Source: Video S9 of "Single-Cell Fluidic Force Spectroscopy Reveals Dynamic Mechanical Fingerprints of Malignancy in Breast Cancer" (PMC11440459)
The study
The authors compare MDA-MB-231 human breast cancer cells with normal, lowered or raised levels of the gap junction protein connexin 43 (Cx43). They measure adhesion and mechanical properties and test the response to docetaxel (DTX), a drug that stabilises microtubules.

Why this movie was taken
It is one of three time-lapses, one per cell type, made to go alongside sensor recordings of cells under DTX. This one shows Cx43D cells, which overexpress Cx43 fused to the fluorescent protein Dendra-2. Live cells on a glass-bottom dish; one panel, bright-field (grey) overlaid with fluorescence excited at 488 nm (green, Dendra-2-Cx43). The dot on the bottom timeline marks progress; the label and thicker bar mark treatment with 20 nM DTX. The methods give five pretreatment images at 20-min intervals, then one every 2 min for 60 min; the timeline has no printed times, and whether its frames match these intervals exactly is unsure. No scale bar is visible.

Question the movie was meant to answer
Do the cells' shape, their attachment to the dish and to each other, and the green signal differ before and after DTX is added, and if so how and when?

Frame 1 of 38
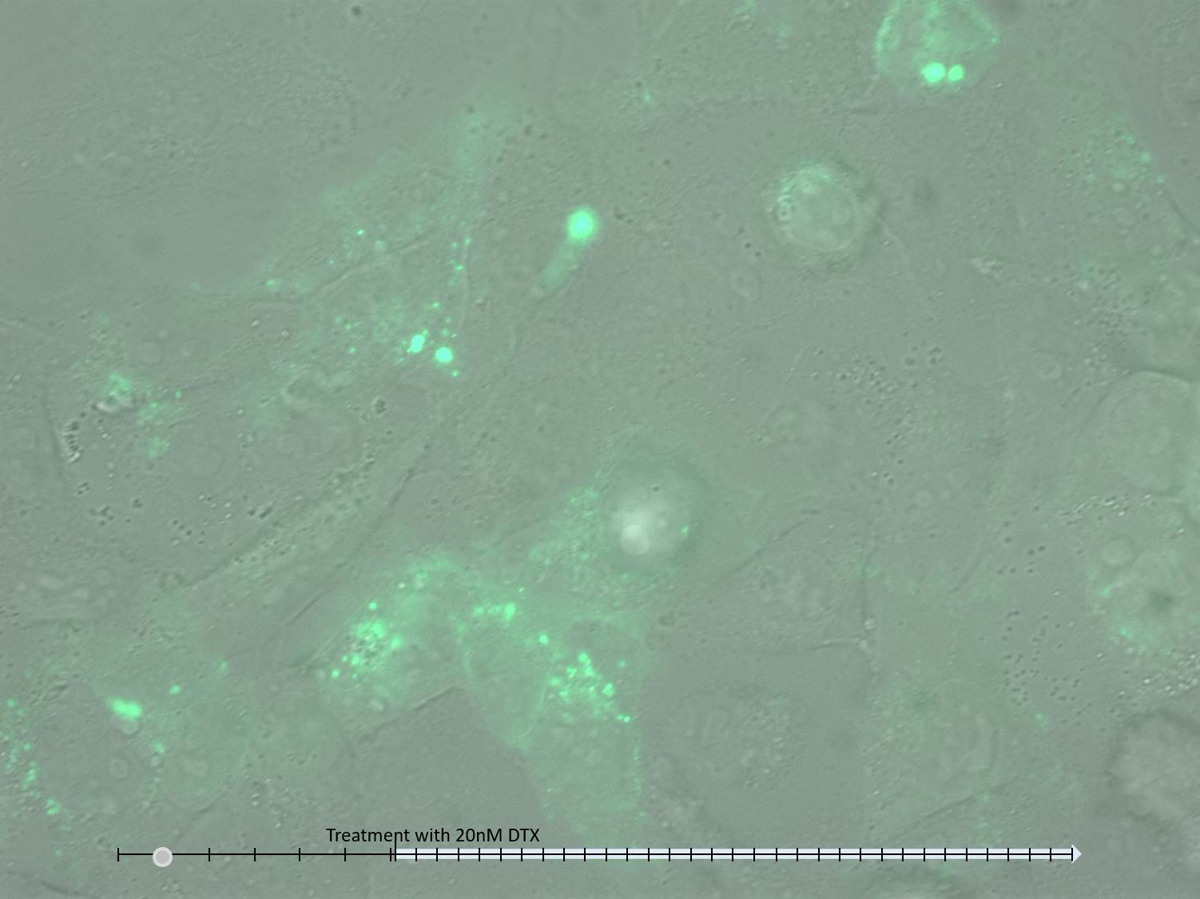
These MDA-MB-231 cells are in their untreated state, before docetaxel: mostly flat and well spread on the glass, with thin edges that meet or overlap their neighbours. A few are rounded, and could be dividing, loosely attached or dying; bright-field alone cannot say which.

In other cells, Cx43 is made in the ER, assembles into six-subunit channels along the secretory pathway and travels to the membrane, partly along microtubules. There it docks with channels of the adjoining cell and clusters into gap junction plaques. Old plaques are swallowed as double-membrane vesicles and degraded, with a protein half-life of about 1 to 3 h (PMC7759836).

Here Dendra-2-Cx43 varies greatly between cells. Much of it sits in clustered puncta inside the spread cells, probably secretory or endolysosomal compartments, over a fainter haze. One rounded cell has a labelled rim and two large bright bodies, perhaps internalised junctions or overexpression aggregates. A few puncta line a cell edge, and a faint straight line marks the boundary between two of the lower labelled cells. It could be a young junction or just two overlapping membranes, and no bright, extended plaque is evident, so coupling cannot be inferred.

Docetaxel will stabilise microtubules, testing whether their altered dynamics change cell spreading, adhesion or Cx43 traffic. Mitotic arrest typically needs hours, so early effects would have to come by another route.

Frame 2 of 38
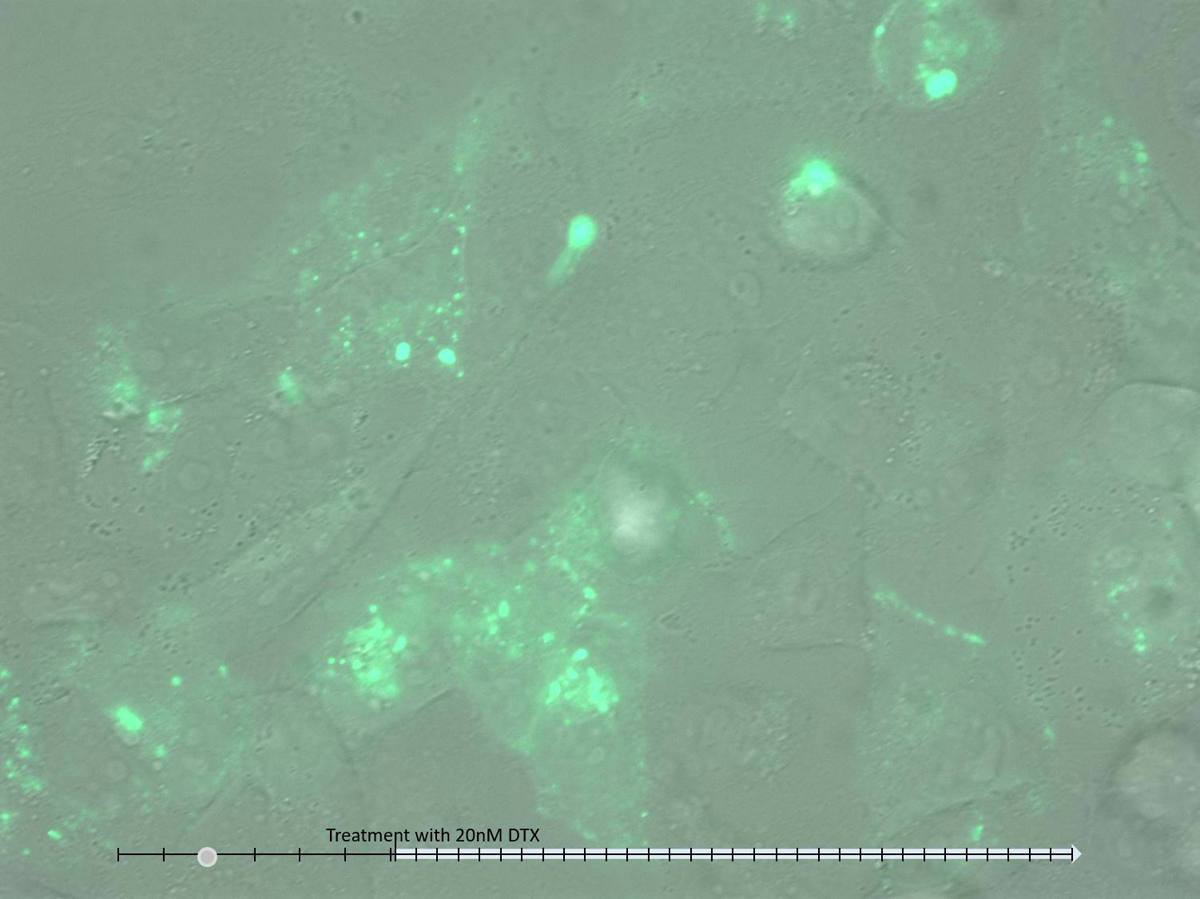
Before any drug, Dendra-2-Cx43 is already being redistributed on its own, so this is the baseline against which docetaxel must be judged. In the spread cells the internal puncta are brighter and more crowded, with the dense clusters filling in, as expected if vesicles gather and fuse in a perinuclear secretory or endolysosomal region. Because the puncta sharpen in many cells at once, a small focus shift probably contributes, so this is not evidence of more protein.

Local changes are harder to explain that way. A broken row of Cx43 puncta now runs along what looks like a boundary between flat cells, with a shorter row beside the central rounded cell. These could be young or fragmentary junction plaques, which amends the earlier view that extended plaques were lacking, although coupling remains unproven. One rounded cell now has a bright Cx43 mass at one side, perhaps an aggregate moving into focus.

The spread cells keep their outlines and stay attached.

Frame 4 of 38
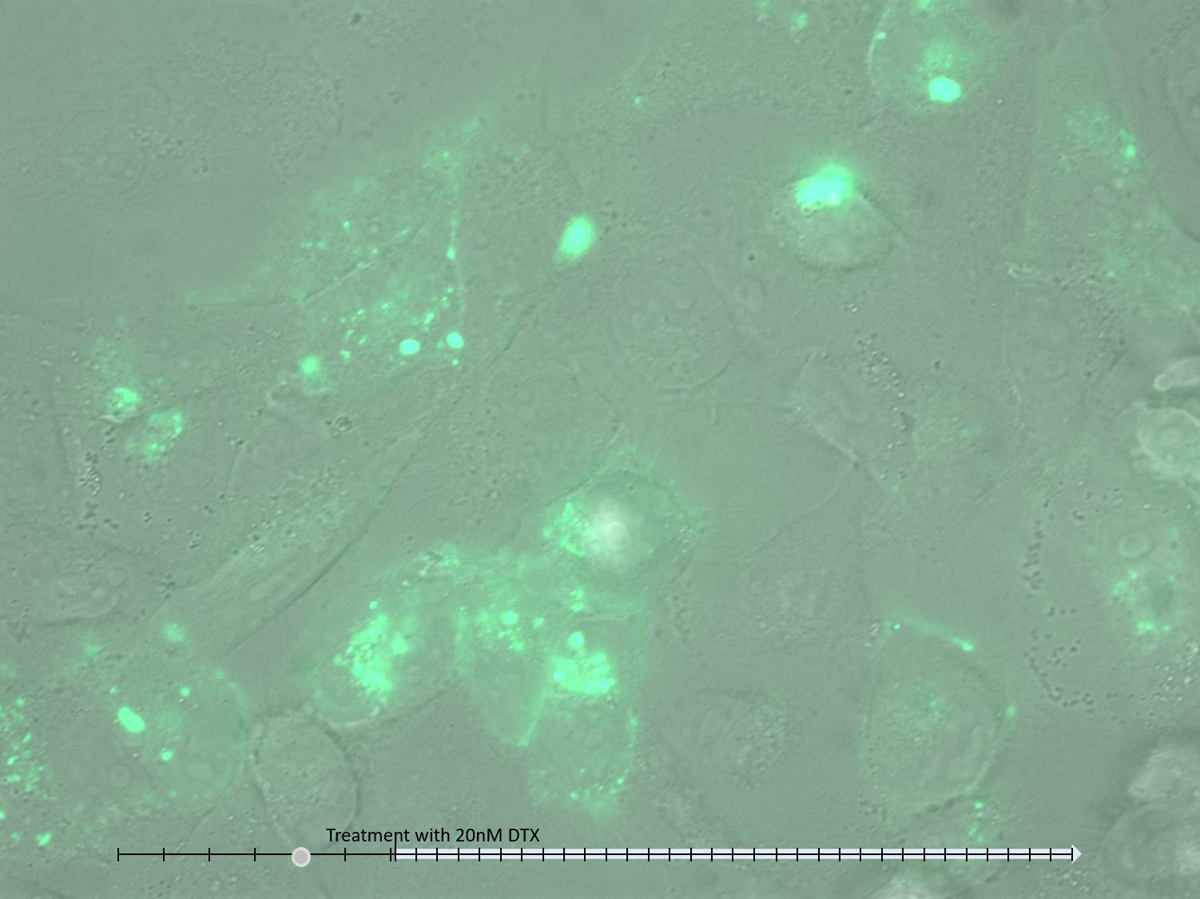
Several cells are pulling in their margins and getting thicker while still untreated, so contraction is part of the baseline and cannot later be credited to docetaxel. The lower edge of the central labelled group has drawn back, and neighbouring cells have gained rounded, distinct outlines. At the far side, cells have become compact and lobed. Ordinary motility or weakening adhesion could do this, as could imaging stress. A focus shift may exaggerate the new outlines, but not the retraction.

Dendra-2-Cx43 moves with the cells. The short row beside the central rounded cell broke up and faded while puncta gathered on its opposite side, so that row was probably not a stable plaque. The longer row persists, less beaded, along a rounded margin, which fits a junction or edge-bound Cx43.

The Cx43 mass in the other rounded cell enlarged stepwise, favouring accumulation over my earlier focus explanation, though defocus remains possible. A small isolated labelled body drew in its tail, perhaps a retracting cell fragment.

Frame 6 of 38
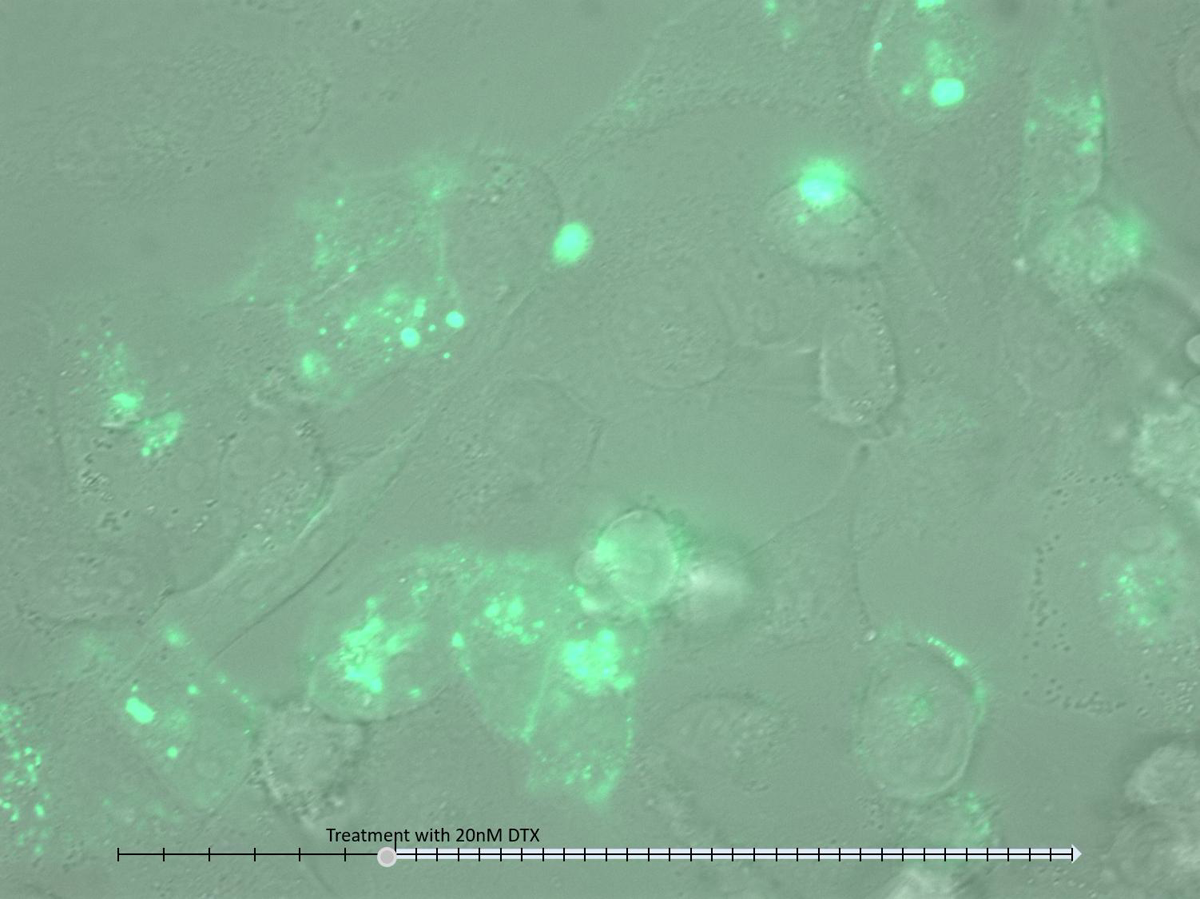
Cells are still losing spread area and rounding before docetaxel, since the marker sits just short of the treatment start. The central labelled cell first pulls in its skirt and gains a sharp margin, then shrinks to a smaller sphere with blebs at its edge. Actomyosin contraction with loss of adhesions would do this. Blebs can accompany mitotic rounding, detachment or apoptosis, and no chromosome marker distinguishes them. The out-of-focus refractile body over this cell now lies beside it, so my earlier "central rounded cell" may have been a flatter cell with a rounded body above.

An unlabelled cell nearby contracts around a remaining tether, another turns small and granular, and far-side cells become lumpy. With several cells affected, imaging or culture stress seems likelier than mitosis alone.

Dendra-2-Cx43 along the upper group's boundary shortens and fades, while the straight line between two lower labelled neighbours sharpens, so Cx43 may be gathering where their membranes meet or the boundary may be standing more upright as they thicken. An edge arc on the lower rounded cell persists and extends, perhaps membrane-bound Cx43. The large mass rounds up without growing further, weakening my case for accumulation.

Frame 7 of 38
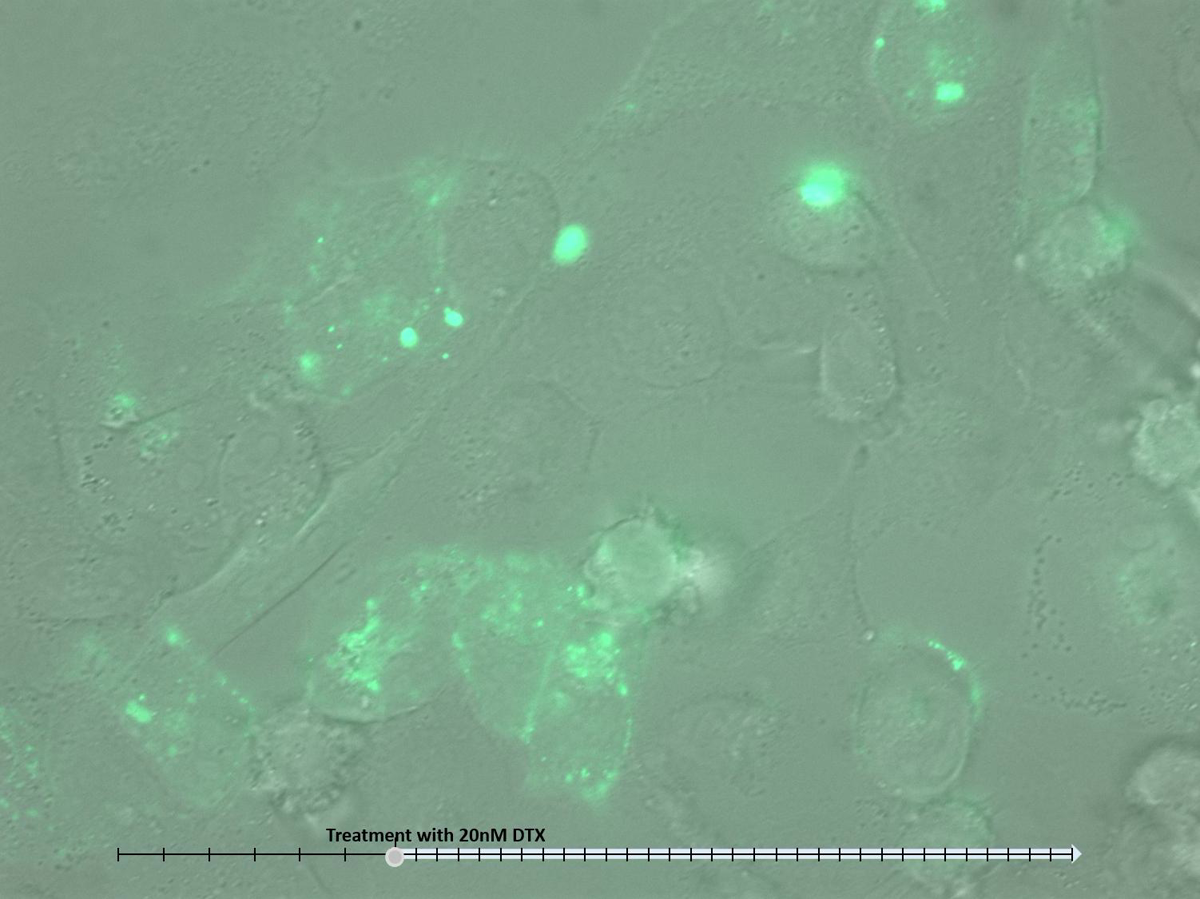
Cells reach the start of docetaxel treatment already rounding, and their largest shape changes continue that trend. The central sphere loses its smooth outline as irregular blebs crowd its margin. Blebbing is pressure-driven bulging where membrane separates from the actin cortex, and here it fits stress, detachment or early death. A rough cell at the far side becomes more compact. Most flat neighbours keep their outlines and attachments, so general loss of adhesion is not evident.

Intracellular Dendra-2-Cx43 dims in many cells: perinuclear clusters thin out and many small puncta vanish from the upper group. Its largest bodies stay bright, and Cx43 along the lower group's boundaries and the rounded cell's edge arc persists. Such a simultaneous drop probably reflects a focus shift as drug was added, perhaps with bleaching, rather than degradation. Docetaxel can bind microtubules within minutes, but this frame cannot isolate an effect on Cx43 traffic.

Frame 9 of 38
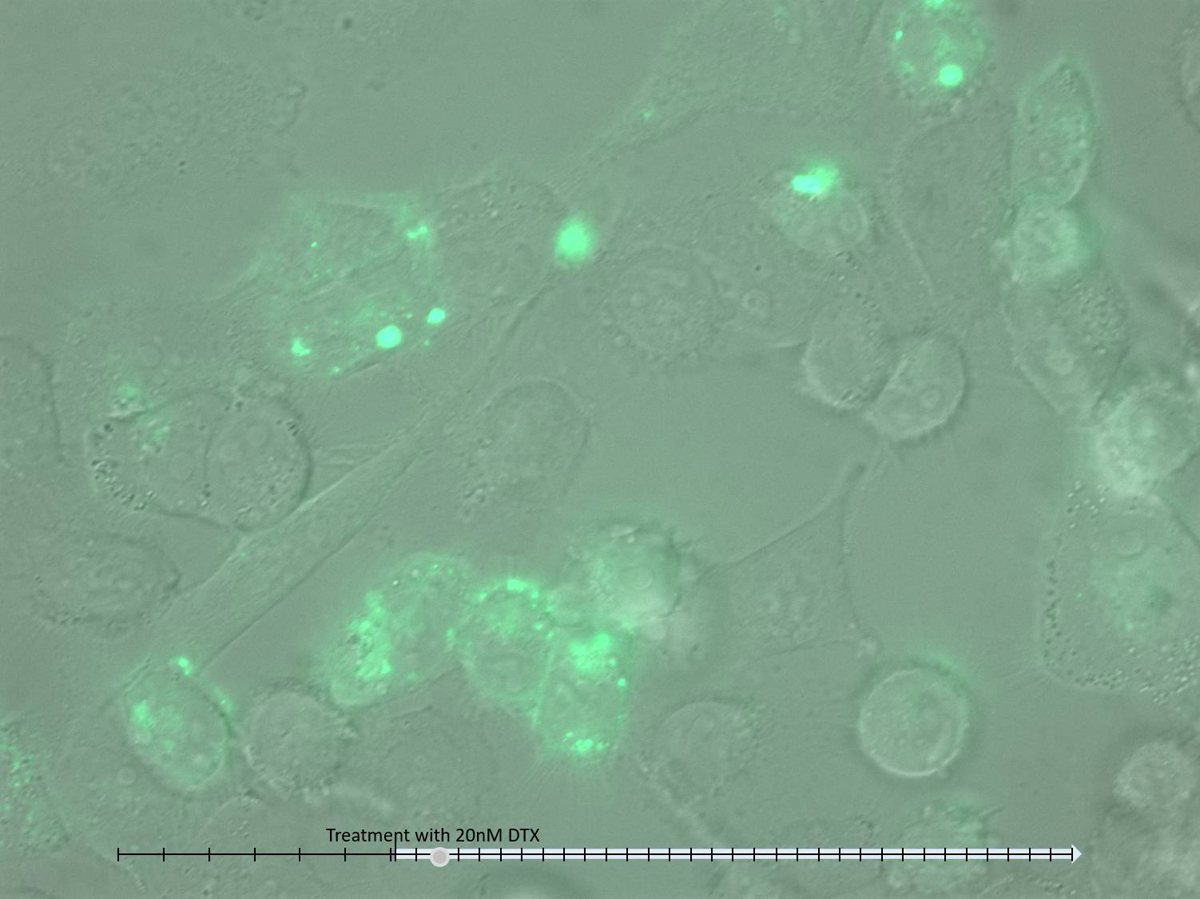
Contraction has become widespread just after docetaxel addition, in labelled and unlabelled cells alike. The lower labelled cells pull in their margins and thicken, quickly at first and then more gradually; a flat cell beside the tethered one rounds up until the two press together. Fine spikes around several shrunken cells are probably retraction fibres, so spread area is falling while attachment persists. The long spindle cell stays extended.

This is too fast for mitotic arrest, but taxanes can also drive contraction directly. In other work they freed the Rho activator GEF-H1 from microtubules within about a minute, and 10 µM paclitaxel made MDA-MB-231 cells round and bleb quickly; docetaxel raised RhoA activity in another cell line at 100 nM (PMC13751295). Whether 20 nM is enough is unknown. The field changes more in the first treated interval than over any of the longer untreated ones, which fits a trigger at drug addition. Medium exchange or cooling came at the same moment, the earlier trend continues, and no vehicle control is shown.

Dendra-2-Cx43 is compacted with the cells: perinuclear clusters tighten and puncta crowd one labelled cell's rim, while the line between it and its neighbour survives, suggesting they remain in contact. The rounded cell's beaded arc disappears as the cell becomes spherical, so it was not a fixed plaque, or it left focus.

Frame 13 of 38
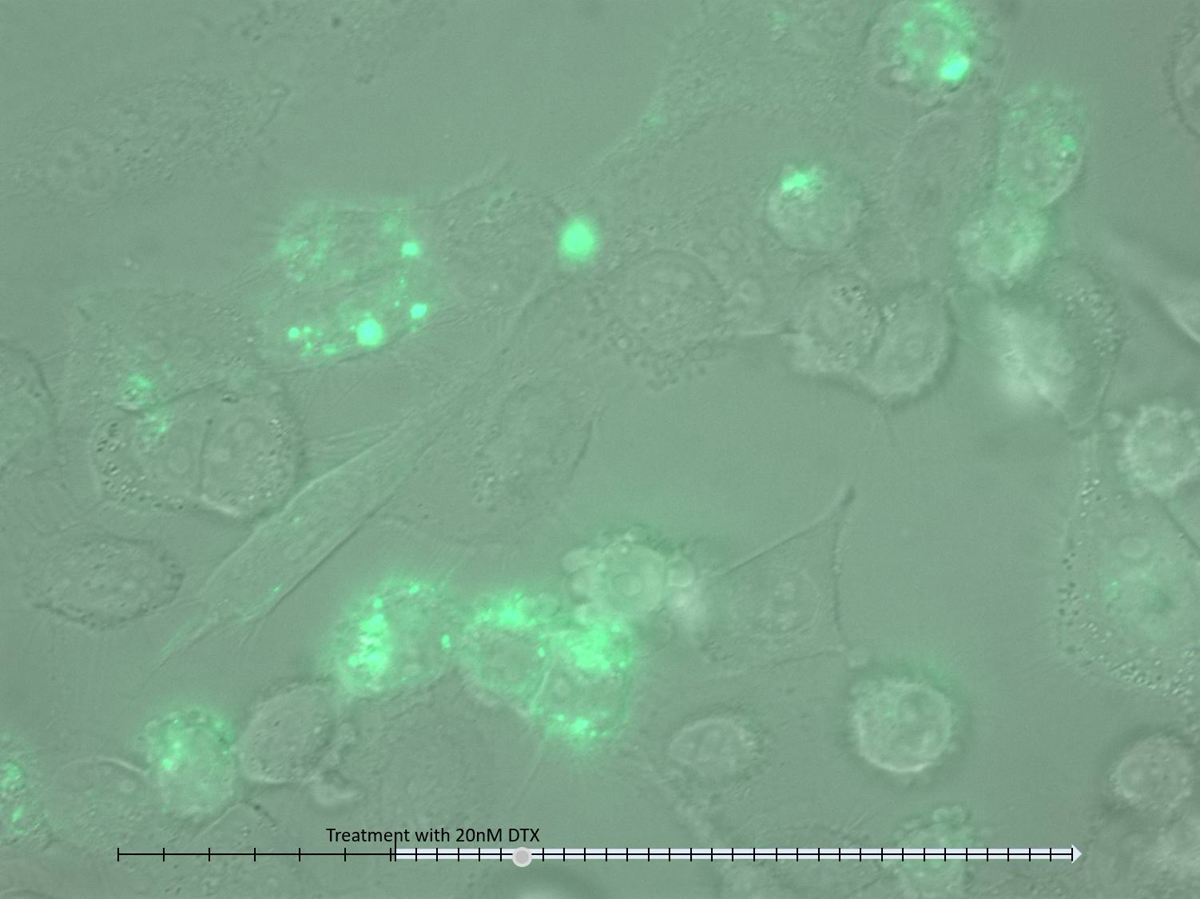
Cells now lose contacts with each other as well as spread area, within roughly twelve minutes of docetaxel if the stated intervals hold. In the far-side chain, one flat cell abruptly thickens into a wedge, parts from the rounded cell below and draws up until it blurs, so it is probably lifting off the glass. The rounded cell becomes a blebbing sphere. Thin strands left near the gap are probably retraction fibres. The long spindle cell also withdraws its lower end, leaving frayed tips, so its earlier resistance was temporary. The unlabelled pair stays pressed together, so detachment is selective.

The central cell's blebs grow into distinct lobes, which fits cortical contractility and possible death, but this continues a pre-drug decline and does not establish a docetaxel effect.

Dendra-2-Cx43 follows cell shape: the lower-left cell loses its edge row of puncta as it rounds, whereas the line between the two labelled neighbours persists. Signal in the lower labelled group climbs back close to its level just before the drug, so the dimming at drug addition was not lasting loss of Cx43. Compaction may add to the rise. The large mass in the rounding upper cell instead dims and shrinks, through dispersal, rotation or defocus.

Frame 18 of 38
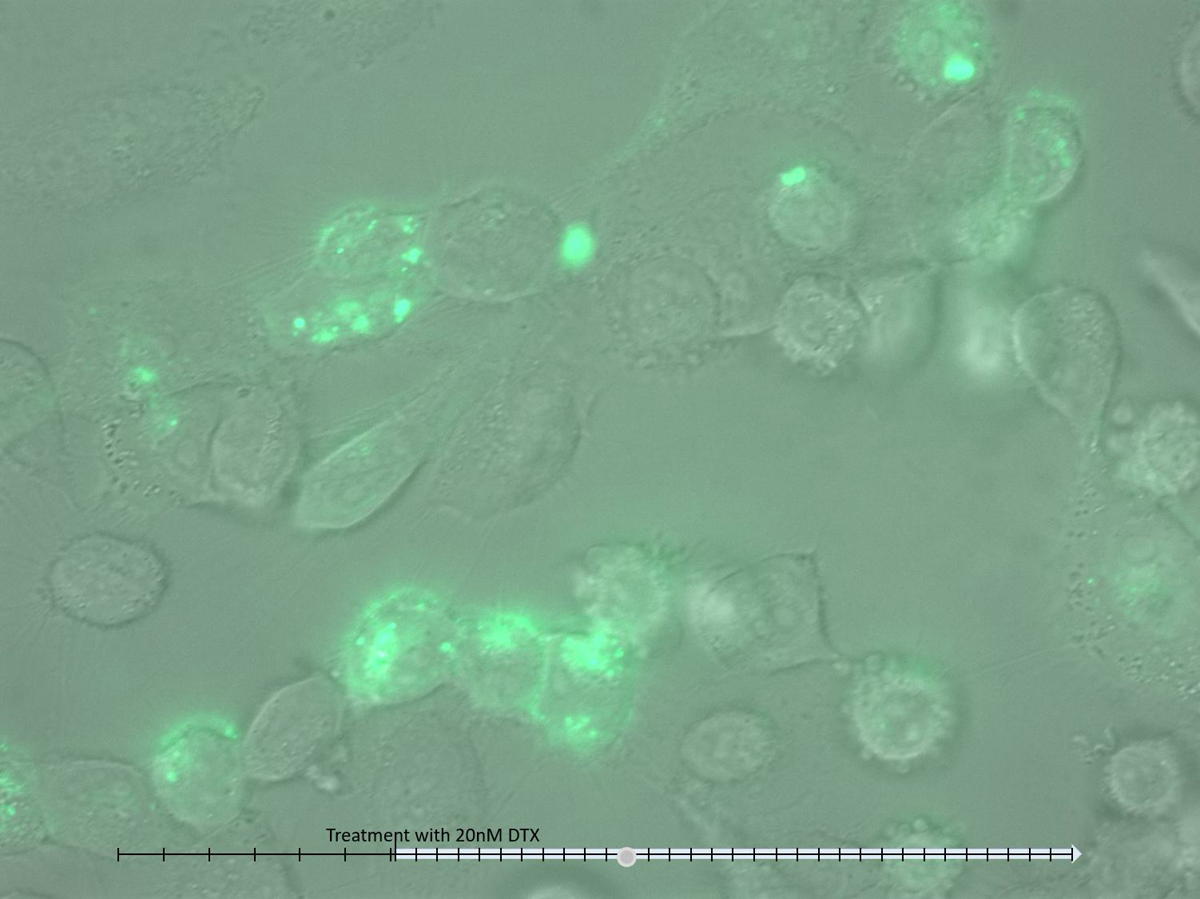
Adhesions are now failing at the ends of elongated cells, so cortical tension pulls them in. The long spindle cell rapidly loses its frayed lower end, which draws up into a smooth, blunt margin, then thickens more slowly. That snap-then-settle course fits release of rear adhesions followed by actomyosin recoil. The flat cell between the central cell and the lower rounded cell shortens its spike gradually while staying linked to that rounded cell. In the far-side chain, the former wedge rises right out of focus, and the granular flat cell that lay beside it thickens into a teardrop, still anchored by its tail. One member of the unlabelled pair also blurs as it lifts, so some cells now hold on only weakly. Several flat neighbours remain spread, so the response is still uneven.

Blebbing spreads to the other cell of the unlabelled pair and to the smooth lower rounded cell. The central cell's large lobes give way to smaller, changing protrusions; such remodelling suggests its cortex is still active, weakening my earlier death reading.

Dendra-2-Cx43 puncta crowd together as the upper group contracts, and its largest body gives way to several smaller ones, through splitting or a focus change. The line between the lower labelled neighbours survives, so their contact outlasts their spreading. The pre-drug trend still prevents blaming docetaxel alone.

